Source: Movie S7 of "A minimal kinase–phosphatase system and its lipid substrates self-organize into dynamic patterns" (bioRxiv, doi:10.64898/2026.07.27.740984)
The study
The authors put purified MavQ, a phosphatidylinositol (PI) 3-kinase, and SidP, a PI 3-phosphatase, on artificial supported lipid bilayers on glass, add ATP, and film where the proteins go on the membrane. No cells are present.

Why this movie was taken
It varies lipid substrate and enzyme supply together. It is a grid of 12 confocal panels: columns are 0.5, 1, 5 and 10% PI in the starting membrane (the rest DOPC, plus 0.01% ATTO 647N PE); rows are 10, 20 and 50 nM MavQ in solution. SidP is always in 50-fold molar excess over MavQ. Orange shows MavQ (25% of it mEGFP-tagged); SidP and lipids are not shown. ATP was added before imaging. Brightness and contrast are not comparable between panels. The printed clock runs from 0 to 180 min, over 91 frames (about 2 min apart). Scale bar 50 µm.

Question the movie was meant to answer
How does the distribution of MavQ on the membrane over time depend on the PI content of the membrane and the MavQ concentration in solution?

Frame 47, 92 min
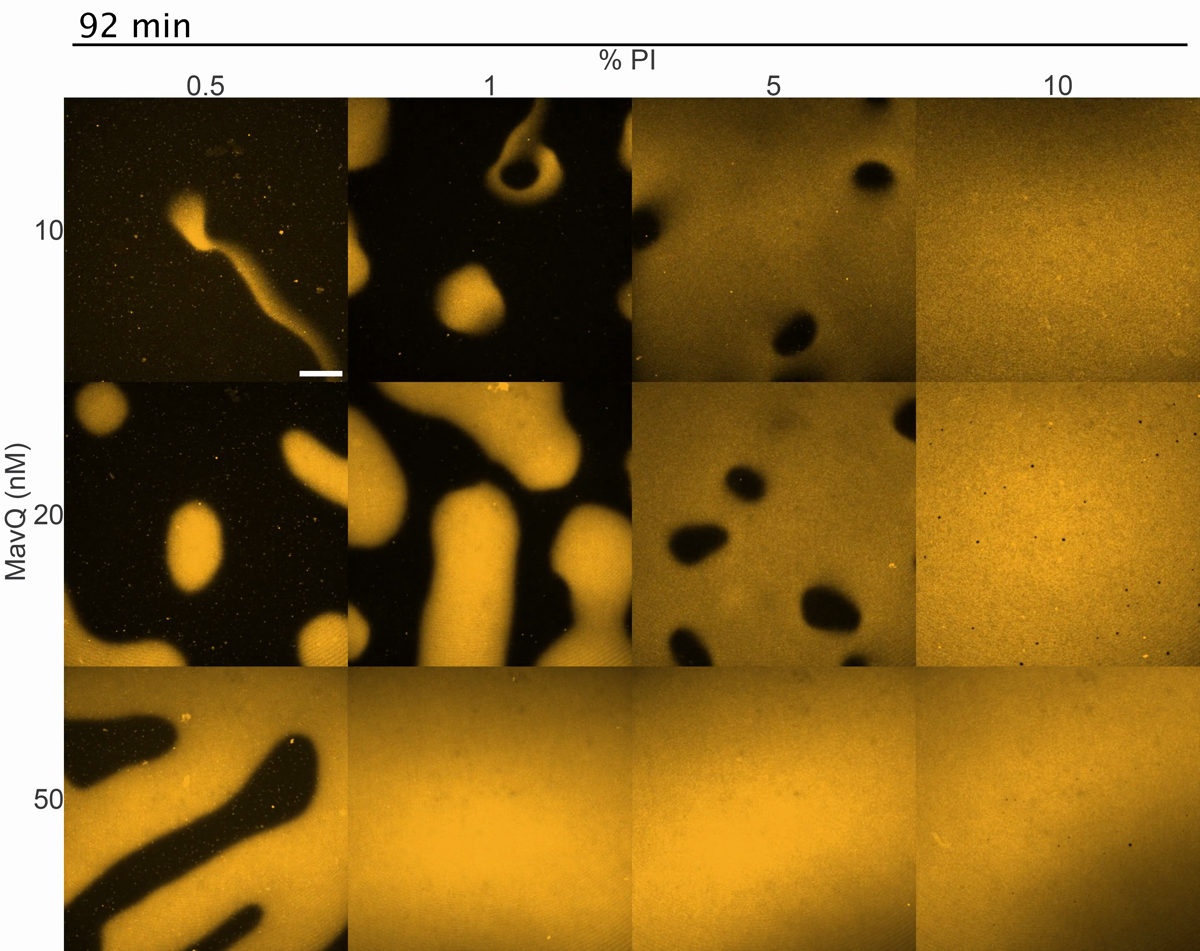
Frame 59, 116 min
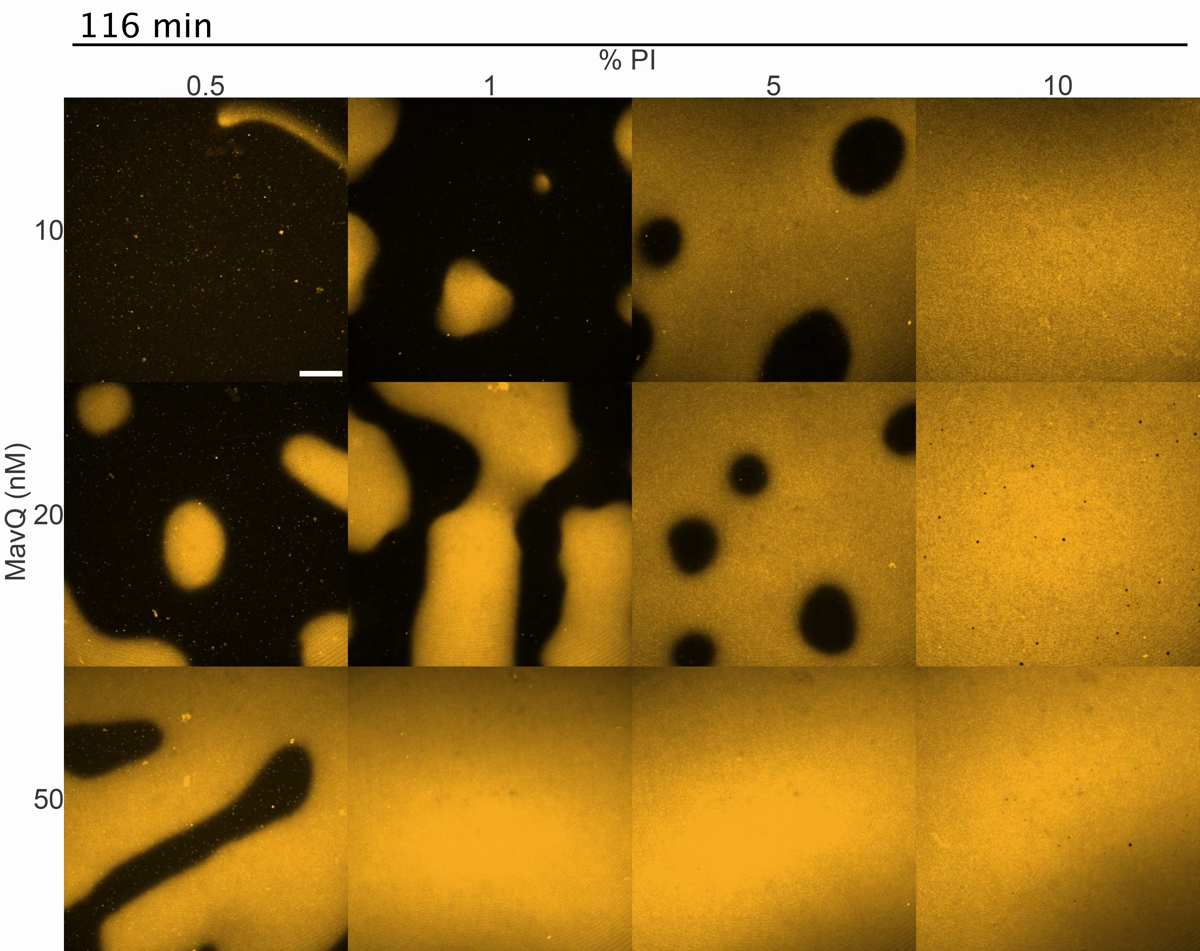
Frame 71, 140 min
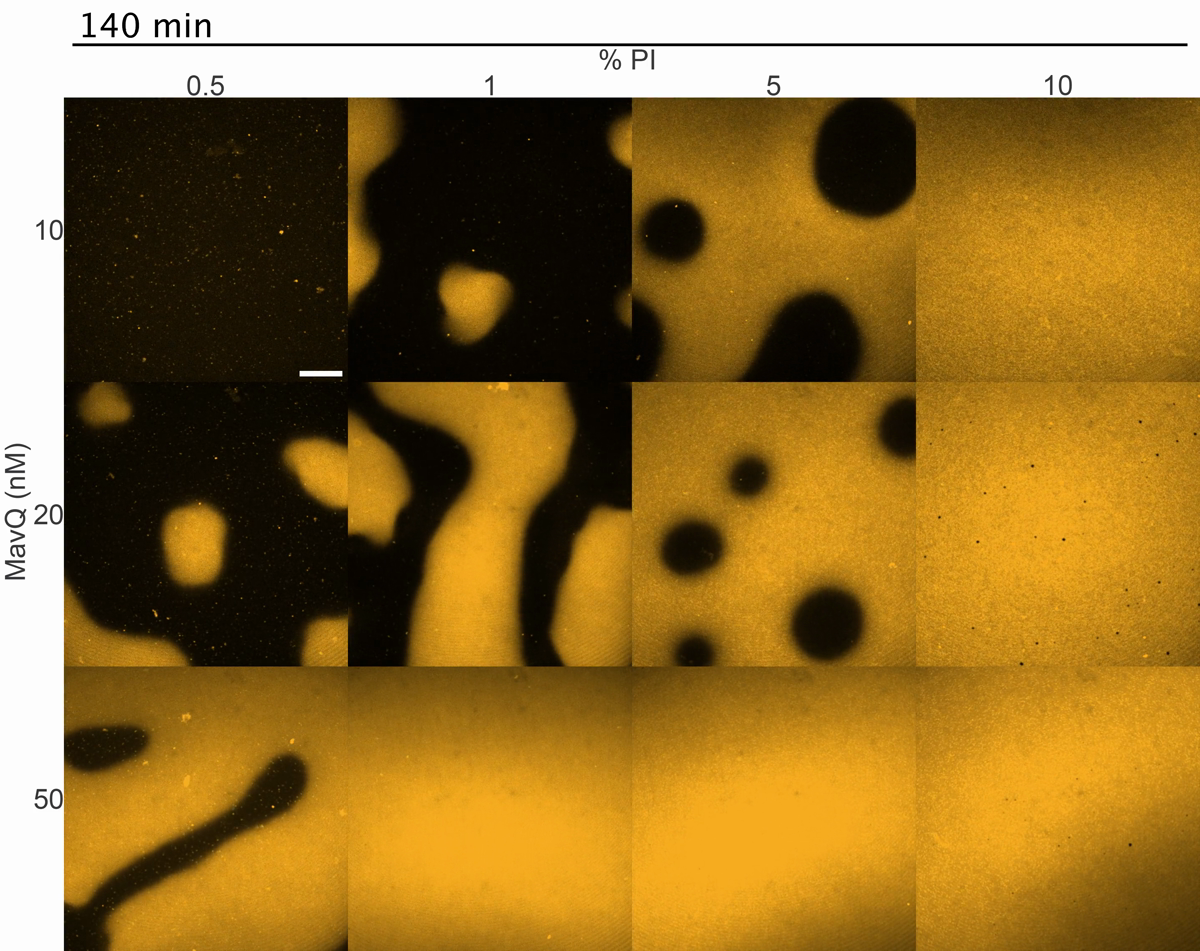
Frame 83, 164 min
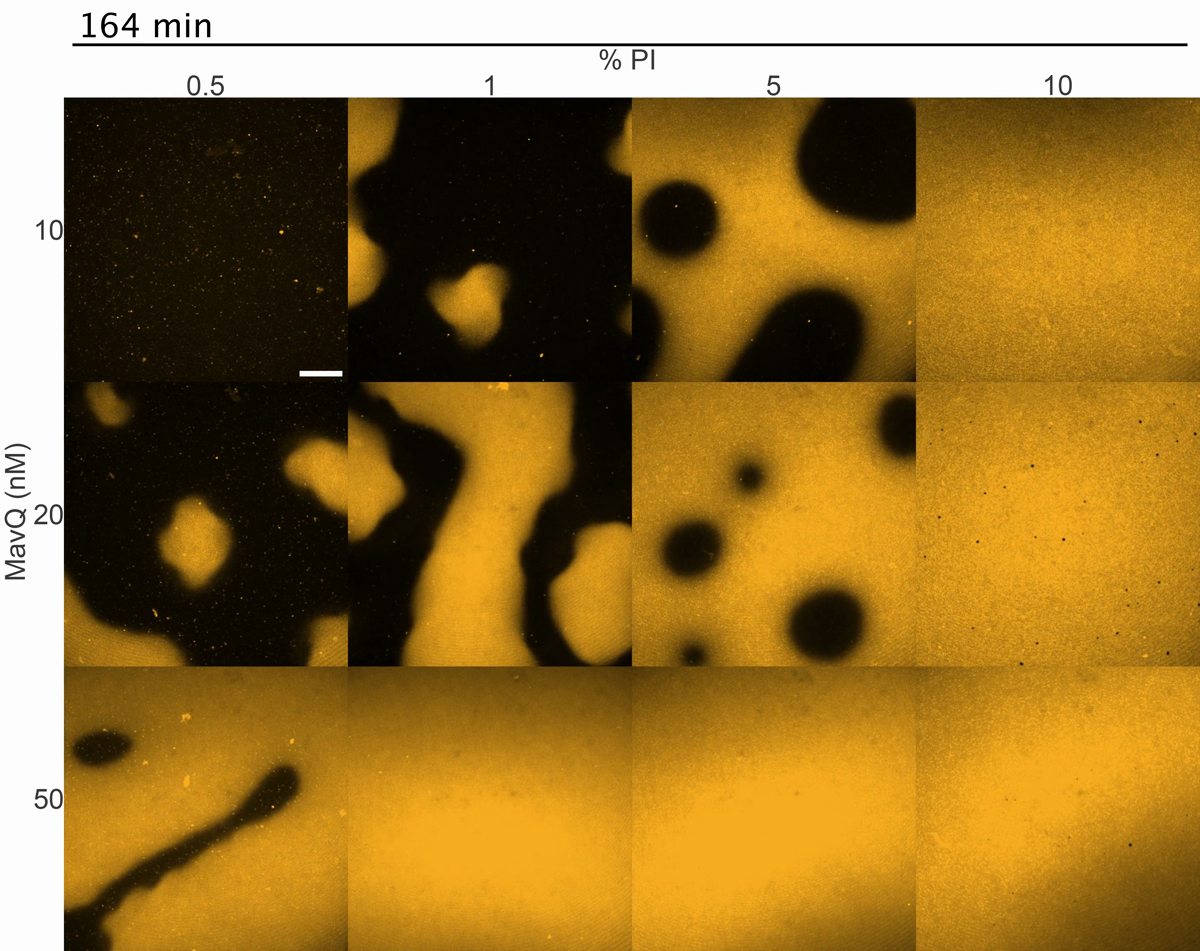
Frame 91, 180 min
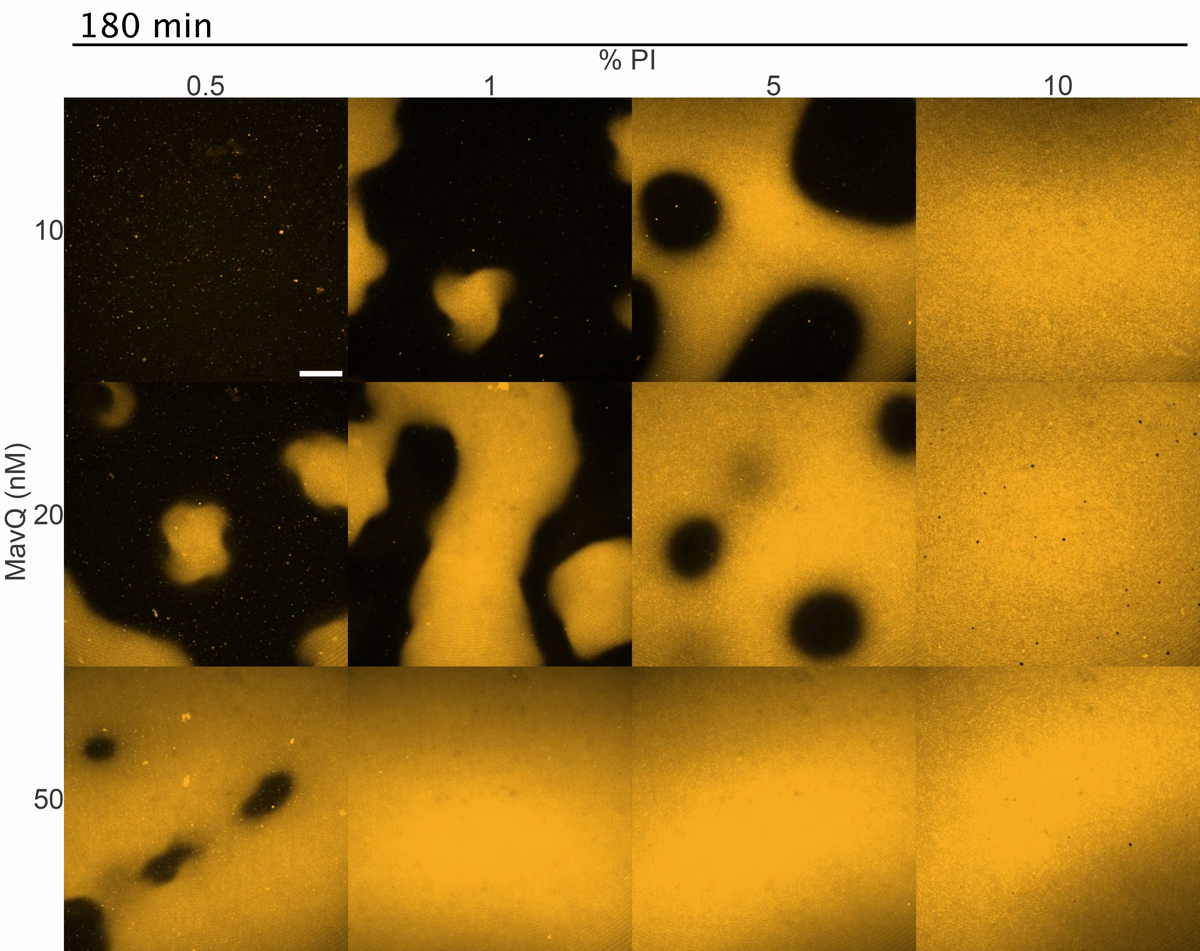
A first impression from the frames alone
A smooth, quiet island starts an in-place, standing-wave-like oscillation of four lobes and notches. Seen: the island is a smooth oval at about 76-102 min, turns angular from about 108-116 min, then becomes four-lobed. Its lobes and notches exchange places and return to the same arrangement in about 10 min, with no steady rotation. Inference: this could be a balanced superposition of clockwise and anticlockwise edge waves, that is, the standing form of the instability that rotates at 1% PI and 10 nM. The choice between standing and travelling forms would then depend on composition or island size.

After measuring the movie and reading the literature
Protein island's edge sways in place, not rotating
In one of three rims measured, the edge of a membrane-bound MavQ island shows a growing 10-minute four-lobed ripple that swings in place because waves run both ways around the rim in nearly equal strength, while a similar-sized island in another panel and a blob in the same panel carry one-way waves.

Two tests the claim needs could not be run: imaging faster than 2 min, and repeats on other complete islands at this condition. What follows concerns one rim of three measured.

MavQ-rich islands on these membranes have moving edges. The question was whether one island, at 0.5% PI and 20 nM MavQ, oscillates in place instead of rotating.

The oscillation is real. The island is an oval that becomes angular and then lobed while its area hardly changes. Its four-lobe component has a 10.1-min period and grows from 0.30 px rms at 84-104 min to 2.82 px at 160-180 min. The island was therefore not truly quiet before. Surface specks stay fixed. The dark-hole control is only partial, because tracking failed on some of each rim.

The standing-wave reading holds for the four-lobe component. Clockwise and anticlockwise amplitudes differ by a factor of 1.23, against 44 for the main mode of the rotating island at 1% PI and 10 nM, and 52 for a synthetic rotation. Both directions stand hundreds of times above the noise floor from 102 min on, and no noise draw matched the flat path. Some rim points hardly move while neighbours swing in antiphase. A fast rotation sampled too slowly would still be one-signed in each mode.

Other measurements go against a pure standing wave. The three- and five-lobe components lean clockwise. Late on, waves leave the lower pole both ways at about 7 µm/min, and the left side looks travelling. Total chirality drifts to +0.19 to +0.40. Yet the four-lobe part is still standing at the end, so a transition to rotation is not established. The earliest window, 74-112 min, is only weakly separated from noise.

The best explanation is ordinary edge waves going both ways and adding up. In the same panel, another blob carries one-way waves with a 10.2-min period, 95% anticlockwise. Composition alone therefore does not fix the form. Size does not separate the two islands either: radii are 35 and 33 px. Oval shape, a local source or chance are untested.

The paper mentions wavy edges at low PI, compares them with capillary waves, and draws rotation of the other island. I found no standing form in its text or in Figs S4, S7, 3 and 4. Standing waves that turn into travelling ones are known for Min proteins in artificial cells, and standing Min waves on flat membranes. The theory paper cited for capillary waves was not opened.

I rate this a new case of a known kind, of moderate interest. It was seen by eye in none of three other experimental movies, two of which lack suitable islands.

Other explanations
1. Aliased fast rotation, about 0.03. For: frames are 2 min apart; sub-30 s imaging could not be done here. Against: an aliased pure rotation is still one-signed in each mode (except at the exact 4-min Nyquist period), so it cannot give both directions at 10 min.
2. Composition chooses the standing form, about 0.15. For: the rotor is at another composition. Against: the blob in the same panel is 95% one-way at the same period. PI and MavQ both differ from the rotor, n = 1 each.
3. Island size chooses the form, about 0.1. Against: mean radii are 35 and 33 px. Untested across many islands.
4. Oval shape or high-curvature poles seed two-way waves, about 0.4 as a contributing cause. For: initial oval; late source at the lower pole. One case, not tested.
5. Drift, focus or illumination, about 0.02. Against: fixed specks and angle-dependent phase.
6. Measurement noise, under 0.02 after 102 min; up to about 0.05 for 74-112 min.
7. Pinning at a membrane defect, about 0.15. A bright speck sits near 85 deg and distorts the radius there; mode 4 stayed standing after that stretch was interpolated out.

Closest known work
Nearest in system: source preprint PMC13483921 (opened by DOI). Same wavy edges and movie; shows rotation only. New here: the standing form on one rim, its period and growth.
Nearest in phenomenon: PMC9177070, Takada 2022 (opened). Min waves in artificial cells: standing first, often turning into travelling waves; protein balance sets the mode. Differs: concentration wave in a droplet, not a moving domain edge.
PMC8155659, Kretschmer 2021 (opened). Standing Min waves on flat bilayers with a higher-affinity MinD mutant. Differs: bulk pattern, no rim.
PMC13490374 (abstract opening only): interfacial waves on droplets driven by swimming bacteria.
PMC3305346 (abstract opening only): travelling boundary curvature waves on Dictyostelium.
Raßhofer et al. 2025, Phys. Rev. Res. 7, 043240, cited by the source: not found in the search and NOT opened; it may already treat standing edge modes in theory.

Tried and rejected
A standing wave in every mode: rejected (modes 3 and 5 lean clockwise). Standing-to-rotating transition: not established; total chirality drifts to +0.19 to +0.40 but mode 4 stays standing. The rotor as a former standing wave: not supported; its mode 3 chirality is already +0.77 at 48-78 min. Aliasing: rejected by two-signed spectra, though faster imaging is not available. Size and composition as sole controls: not supported. Upper-left island: cut by the border and shrinking, mixed kymograph, not counted. Hole controls: the tracker failed on part of each rim, so only a partial negative control.

